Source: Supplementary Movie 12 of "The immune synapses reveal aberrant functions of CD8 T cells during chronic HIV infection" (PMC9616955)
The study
The authors place human blood CD8 T cells from people with and without HIV on glass-supported planar lipid bilayers carrying anti-CD3 antibody and ICAM-1, which mimic a target cell surface, and film the contact that forms and the release of granules there.

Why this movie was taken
It shows one CD8 T cell, an example of one of the four contact types into which the authors sort cells. Red is Alexa Fluor 568 anti-CD107a Fab added to the medium, imaged by TIRF; it labels CD107a exposed at the cell surface when granules fuse with the membrane. Blue is Cy5 ICAM-1 in the bilayer, imaged by widefield. Anti-CD3 was also imaged but is not shown here. Single panel, 22 frames, one image per minute, begun after about 2 min of contact; no clock or scale bar is visible in the frames checked. The movie legend does not give donor or T cell subset; the text also cites this movie when discussing naive cells from people with HIV.

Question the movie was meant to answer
Where and when does CD107a signal appear at the contact, how does it change with time, and how is ICAM-1 distributed meanwhile?

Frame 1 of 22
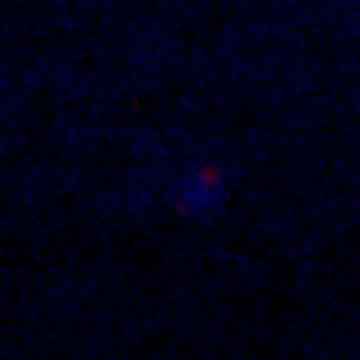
A CD8 T cell kills by building an immunological synapse: its T cell receptors signal, its integrin LFA-1 grips ICAM-1, and lytic granules carrying perforin and granzymes travel along microtubules to fuse with the membrane facing the target. Here anti-CD3 in the bilayer triggers the receptor and mobile ICAM-1 supplies the ligand for LFA-1. In well-formed synapses described in other work, LFA-1–ICAM-1 bonds form a ring that seals around a central secretory zone. Granule fusion puts CD107a, a granule membrane protein, on the surface, where the Fab in the medium can bind it, so the signal reports exposed CD107a rather than the granule cargo or killing itself.

About two minutes into contact, the cell has only begun to grip through LFA-1: ICAM-1 is weakly enriched in one small, compact patch, with no ring evident. CD107a is already exposed at two spots on opposite edges of that patch, one clearly stronger. Early degranulation probably explains them, although CD107a already on the surface or bound Fab clumps could look the same in a single frame. A third, very faint spot lies well away from the patch, but probably still under the cell: in the authors' anti-CD3 images of this same cell, receptor clusters already reach that site, so T cell receptor contact is wider than the ICAM-1 patch. The coming frames test whether adhesion organises and whether release grows, and where.

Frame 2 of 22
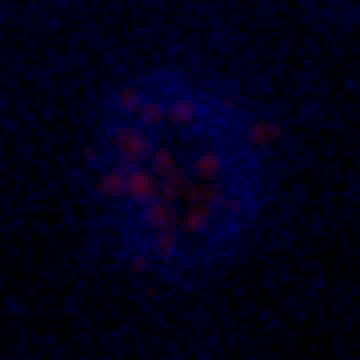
Within one minute the cell has spread over the bilayer, probably because receptor signalling activated LFA-1 and drove actin to push the membrane outward. The small ICAM-1 patch has given way to a broad band that runs all the way round a less enriched middle, roughly three times the level of the surrounding bilayer and stronger on one flank. This is an early adhesion ring, already closed at this resolution but weak and uneven, so whether it seals the contact is unknown.

CD107a is now exposed at roughly fifteen separate spots, with weaker diffuse signal between some of them. Several lie in the middle, where ICAM-1 is lower, but many overlap the band, and a few sit at or beyond its edge, so exposure is not confined to a central secretory zone. Many granules may have fused at dispersed sites, perhaps before microtubules focused their delivery. However, spreading also brings already labelled membrane into TIRF range, so the spots cannot be counted as fusions.

The faint spot that lay away from the ICAM-1 patch a minute ago now falls near CD107a within the enlarged contact, which fits an early touch by this cell.

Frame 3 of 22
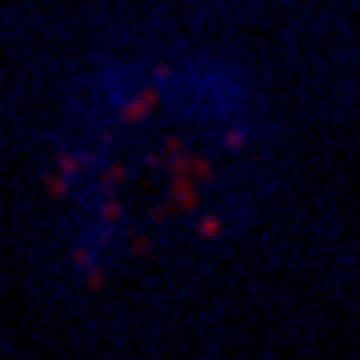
The cell opens its early adhesion ring while exposing more CD107a than a minute ago. ICAM-1 has fallen close to bilayer level along the lower part of the contact and has faded along the flank where it was strongest; what remains is a diffuse arc on the adjacent upper side and a thinner band on the opposite flank. LFA-1 bonds are probably being lost and remade as the actin-driven edge shifts. CD107a spots now lie farther out on that opposite side, which suggests the cell has extended or moved that way.

Total exposed CD107a has risen by about a quarter and the brightest spot is nearly twice as strong as any a minute ago, which makes new granule fusion likely. Exposure remains scattered: that brightest spot lies on the lower flank, where ICAM-1 has thinned, another bright pair lies toward the upper arc, and an elongated cluster has gathered in the ICAM-1-poor middle beside a small area low in both signals. New fusion could build the central cluster, as could inward transport of CD107a already exposed. At one image per minute the spots cannot be matched individually, so the share of each is not settled.

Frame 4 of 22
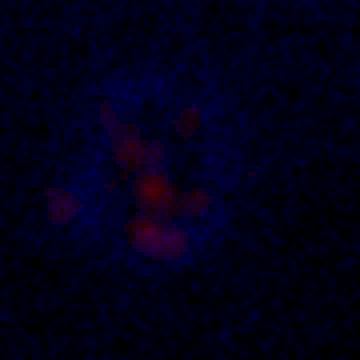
The cell is gathering its exposed CD107a toward the middle of the contact. The scattered spots have given way to a few broader patches, the brightest of which fills the small central area that was low in both signals a minute ago. Most outlying spots are gone, although one patch persists at the margin and another large one lies toward the edge, overlapping faint ICAM-1. Centripetal actin flow probably carried labelled membrane inward, while endocytosis or loss of close contact could have removed peripheral signal. New fusion in the middle may have contributed, but total CD107a has dropped by about a quarter and the patches are dimmer at their peaks than the best earlier spots, so there is no clear burst of release. Their softness could mean CD107a spreading in the membrane, or slight defocus.

The cell has closed its adhesion ring again around the CD107a-rich middle. ICAM-1 lies on every side at roughly two to three times the level of the surrounding bilayer, more evenly than two minutes ago. LFA-1 has probably re-engaged where bonds were lost, although a ring this weak need not seal the contact.

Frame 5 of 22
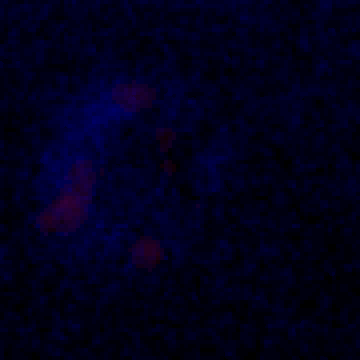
The contact is becoming lopsided: the cell now concentrates its adhesion on one flank, where ICAM-1 has brightened into a broad crescent, leaving only a faint patch opposite. LFA-1 is probably binding more ICAM-1 there as actin-driven protrusion becomes biased to that side. In other T cells, such broken symmetry often accompanies crawling, but without a cell outline this could also be a ring still being rearranged.

The cell has not kept CD107a in the middle, so the gathering I described a minute ago was transient rather than the start of a stable secretory centre. The bright central patch is gone, leaving two faint spots, while the main exposed CD107a forms an elongated patch overlapping the lower part of the crescent, with others at its upper end and near the lower margin. Endocytosis, dispersal or lifting of the central membrane out of TIRF range could explain the loss; the marginal patches may be moved membrane or new fusions. CD107a is dimmer overall, arguing against a large new burst of release.

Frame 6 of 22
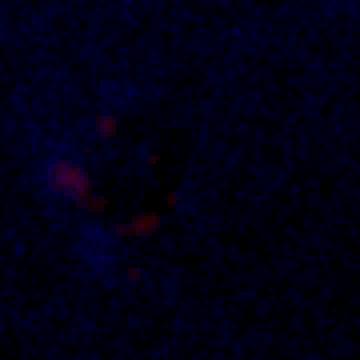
The cell has let go of most of its one-sided adhesion. The ICAM-1 crescent has faded within a minute, leaving weak haze on the same flank and a small patch farther down, toward the lower margin. LFA-1 bonds there were probably released as the actin-driven edge retracted or shifted, so the lopsidedness has not, so far, become sustained crawling.

The middle of the contact is now more clearly depleted, with ICAM-1 well below the level of the surrounding bilayer. The depletion follows the receptors: in the authors' anti-CD3 images of this same cell, bound anti-CD3 has packed into a dense C whose arms are where ICAM-1 is lowest. Receptor complexes hold the membranes closer together than LFA-1–ICAM-1 bonds do, and models segregate the two for that reason (PMC8145674), so exclusion by packed receptors is the likely cause. No continuous adhesive ring surrounds the zone.

Exposed CD107a lies mostly along the border of this zone, in a broken arc: a compact bright patch on the flank, still overlapping weak ICAM-1, a second patch along the lower border, and small spots between and beyond. Only a faint spot remains in the middle. Rearrangement of labelled membrane could produce this arc, as could new fusions at its border; one-minute sampling cannot separate them.

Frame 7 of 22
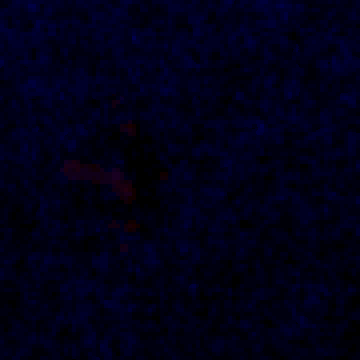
The cell has now lost nearly all visible adhesive enrichment. The weak ICAM-1 left on the flank and toward the lower margin has fallen to about the level of the surrounding bilayer. LFA-1 is probably holding too little ICAM-1 to stand out, although widefield haze could hide sparse bonds. The ICAM-1-poor middle persists and appears to extend in patches toward the formerly adhesive flank. Whatever clears ICAM-1 there does not need a visible adhesive ring around it.

CD107a is still exposed but dimmer. The bright flank patch has given way to a long, faint band reaching from that flank into the depleted zone, while the lower-border patch has shrunk to small spots. The cell may be drawing labelled membrane inward as that flank retracts; the band could also be a membrane fold or new fusions. The overall dimming favours redistribution with endocytosis, bleaching or lifting from the bilayer over a fresh burst of release.

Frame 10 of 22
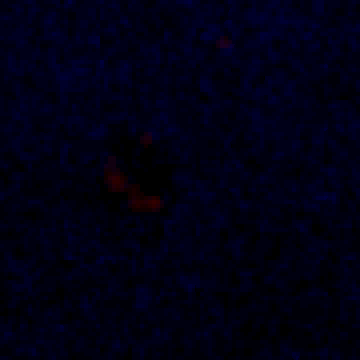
The cell keeps rearranging its exposed CD107a around a persistent ICAM-1-poor zone, without building a stable adhesive ring. A minute after the faint band, CD107a brightened into a compact patch on the upper border of that zone, beside a weak, brief ICAM-1 haze. It then split among patches on several sides, and now forms a broken arc along the lower flank, with one small spot opposite.

The rebrightening means the earlier dimming was not a steady loss. New granule fusions could have added CD107a, but labelled membrane gathering or returning to TIRF range would look similar. The signal no longer reaches far out on the flank, so the contact has probably drawn in.

The ICAM-1 haze has faded again, suggesting LFA-1 adhesion was renewed locally but not stabilised. A faint CD107a spot well outside the contact could be shed membrane, a thin protrusion or unrelated Fab.

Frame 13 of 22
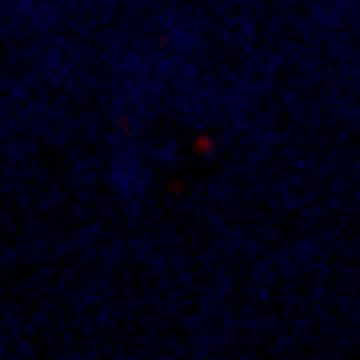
The cell exposes CD107a in brief local bouts, at a different part of the contact each time. The lower-flank arc was largely gone a minute later, leaving faint patches on the upper border and farther out. CD107a then brightened sharply at the lower border as a compact spot, as bright as the strongest early one, with a band trailing from it, partly over a small ICAM-1 patch. Now that is gone too, and one bright spot lies on the side of the ICAM-1-poor zone, with a weaker one below. Sharp spots appearing after a near-blank minute probably include new granule fusions, more so than the earlier dim rearrangements, but membrane re-entering TIRF range remains possible.

The ICAM-1-poor zone changed position in a single step just after the lower-flank arc and has stayed there since. The anti-CD3 focus and the dim cell body moved with it, and so did much of the faint background, so a shift of the field cannot be told from a hop by the cell.

A broad, weak ICAM-1 haze has now appeared along one flank of the zone, next to a small separate patch of anti-CD3 seen in the companion images. Receptor and LFA-1 have probably both re-engaged there. No ring encloses either bright spot, so exposure here proceeds without a visible adhesive seal.

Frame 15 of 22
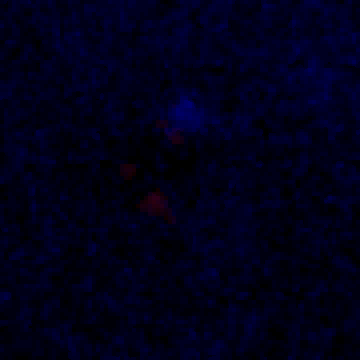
The cell has made a new, compact adhesion on the upper border of its ICAM-1-poor zone, where a patch now stands out more clearly than anything in the preceding minutes. LFA-1 has probably gathered ICAM-1 as the actin-driven edge re-engaged there. The broad haze on the flank vanished within a minute, so it was not a lasting re-engagement, and ICAM-1 within the depleted zone dropped again at the same time. The zone itself has stayed in place.

The bright CD107a spot also disappeared within a minute, probably by endocytosis, dispersal or lifting from the bilayer. CD107a at the lower border strengthened instead, and has since become a softer patch with a short tail, so exposure there outlasts the one-minute bouts I described. Spreading of fused granule membrane could explain this, as could gathering of older label. Fainter spots now lie on the flank and at the inner edge of the new adhesion, which does not enclose the main CD107a patch.

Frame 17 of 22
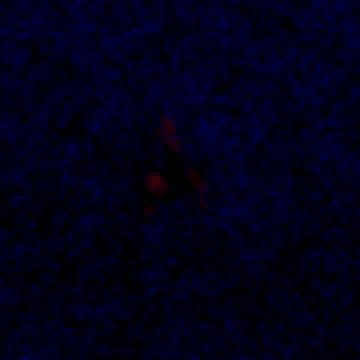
The cell has dropped its compact adhesion within a minute while exposing CD107a more strongly, so the two are not rising together here. ICAM-1 at the upper border fell to about bilayer level, and only faint haze has returned near that site; LFA-1 probably released its bonds as the actin edge shifted.

As the adhesion went, CD107a brightened into a compact spot farther inward than the earlier lower-border patch, with an arm to one side and a faint bridge to a flank spot. The sharp gain suggests new granule fusion, perhaps on top of labelled membrane drawn inward. It did not hold: a minute later CD107a lies around a small, strongly ICAM-1-poor core, as a dimmer round spot on one side, a thin strand opposite and an elongated patch above. The cell may have moved the label outward, or lost it centrally and exposed more at the border. The thin shapes suggest membrane folds or edges. Again, no ICAM-1 ring surrounds these sites.

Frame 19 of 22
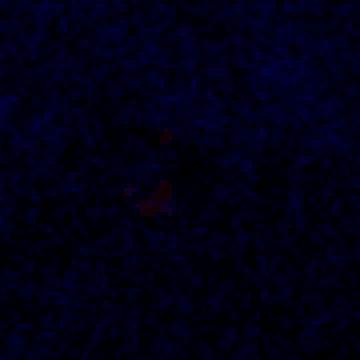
The cell loses most of its visible CD107a within a minute and then regains only a broad, dim patch, so the strong exposure just before was another brief bout. First the round spot, the strand and the upper patch gave way to two small, faint spots flanking the ICAM-1-poor core, the lowest total of the movie. Endocytosis or dispersal could explain this; other work describes dynamin- and clathrin-dependent retrieval of granule membrane components at the synapse (PMC5241346). Lifting of the whole contact from the bilayer is less likely, because the dense anti-CD3 focus remains in the companion images and dims far less than CD107a does. The modest dimming of ICAM-1 across the bilayer is within its earlier fluctuations and does not point to progressive bleaching.

CD107a then returned along the lower side as a soft, irregular patch, with small spots above it and farther out. Unlike the sharp reappearances earlier, this looks more like labelled membrane gathering or coming back into contact than a burst of release, though a few fusions cannot be excluded.

The cell shows no renewed adhesion. The compact ICAM-1-poor core has become less distinct, but the anti-CD3 image is also broader and softer at this minute, so slight defocus probably explains this, and part of the softness of CD107a, better than a loosening contact.

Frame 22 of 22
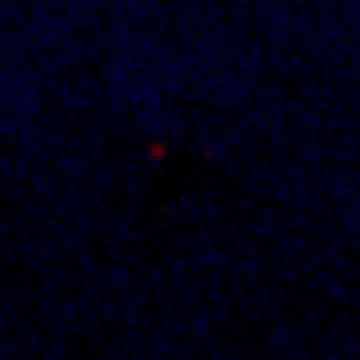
The cell is still exposing CD107a after more than 20 minutes of contact, but at under a tenth of its early total, now as compact spots around the ICAM-1-poor zone. The broad lower patch vanished within a minute, leaving a small flank spot with fainter ones nearby, so that gathering of label did not last. A bright double spot then appeared on the opposite upper border while the flank spot sharpened. The double spot has since faded almost in place to a faint remnant, whereas a single spot on the flank side has become the brightest.

New granule fusions probably contribute to these sharp gains, although the flank spot could be one labelled membrane cluster shifting and brightening as it gathers or approaches the bilayer. The double spot's fading fits endocytosis, dispersal or lifting.

The ICAM-1-poor core is distinct again, in the same place, which fits the idea that it had only been blurred. LFA-1 has not rebuilt the early ring: to the end of this movie, this cell exposes CD107a intermittently at changing sites without a stable adhesive seal.

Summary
A CD8 T cell kills by gripping its target through LFA-1–ICAM-1 bonds while T cell receptor signals drive lytic granules to fuse with the contacting membrane, exposing CD107a. In stable synapses described elsewhere, an adhesive ring surrounds the secretory zone.

This cell began that arrangement but did not keep it. At about 2 min of contact it held one small ICAM-1 patch flanked by two CD107a spots. By 3 min it had spread inside a closed but weak, uneven ICAM-1 ring, with about fifteen scattered CD107a spots. At 4 min the ring opened as CD107a reached its highest total; at 5 min the ring had closed again around gathered CD107a. By 6 min adhesion had become a one-sided crescent, which was almost gone by 8 min.

From 7 min on, the cell kept an ICAM-1-poor zone, which in the authors' anti-CD3 images of the same cell coincides with a dense receptor focus. CD107a came and went at and around it while fading overall. One compact adhesion formed at 16 min and was gone at 17 min as CD107a brightened. At 23 min a sharp CD107a spot still bordered the zone. Granule fusion probably supplied some bouts; membrane movement and endocytosis probably shaped the rest.

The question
CD107a is present at the contact from the first image (frame 1), is strongest and most widespread in frames 2–4, then recurs as smaller, changing patches, with totals under a tenth of the peak by frames 18–22. This agrees with the authors' legend, which places degranulation at the large anti-CD3 spot and says it fades. At first it is scattered in the middle, over ICAM-1 and at the margin (frames 2–5); from frame 8 it lies mostly in or at the border of the ICAM-1-poor zone, without one fixed site. ICAM-1 passes from a patch (frame 1) to a weak ring that closes, opens and closes again (frames 2–4), a crescent (frame 5) and near-background levels with brief local patches (frames 7, 12, 13, 15). No ring is evident from frame 6 on. Onset before frame 1, individual fusion times and killing cannot be determined at one image per minute, and one cell cannot show how common this pattern is.

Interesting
The ICAM-1-poor zone outlasts visible adhesion (frames 7, 22) and matches the anti-CD3 focus. A hole in the bilayer is therefore unlikely. Receptor complexes hold membranes at about 15 nm and LFA-1–ICAM-1 at about 40 nm, and models segregate them for that reason (PMC8145674); crowding by packed antibody and receptor could also exclude ICAM-1. The depletion and its match to anti-CD3 are fairly certain, the mechanism is not. An inert lipid dye, ICAM-1 tethers of different lengths and interference reflection imaging would separate these.

CD107a strengthened as the compact adhesion disappeared (frames 15–16). Loss of adhesion might free cortical actin and permit fusion, but over the whole movie the relation runs the other way: CD107a was highest while ICAM-1 was most enriched around the contact (frames 2–4). Confidence in a causal link is therefore low. Fast imaging of LFA-1, actin and granules across many cells, with LFA-1 blockade, would test it.

CD107a patches often vanish within a minute, even late on (frames 13–14, 17–18). Retrieval of granule membrane by endocytosis is plausible and known at other synapses (PMC5241346); lifting of the whole contact is less likely, since the anti-CD3 focus persists, but local lifting would look the same. Confidence is moderate that the losses are real and low on mechanism. A pH-sensitive granule reporter, a plasma membrane marker and dynamin inhibition, imaged several times per second, would help distinguish them.

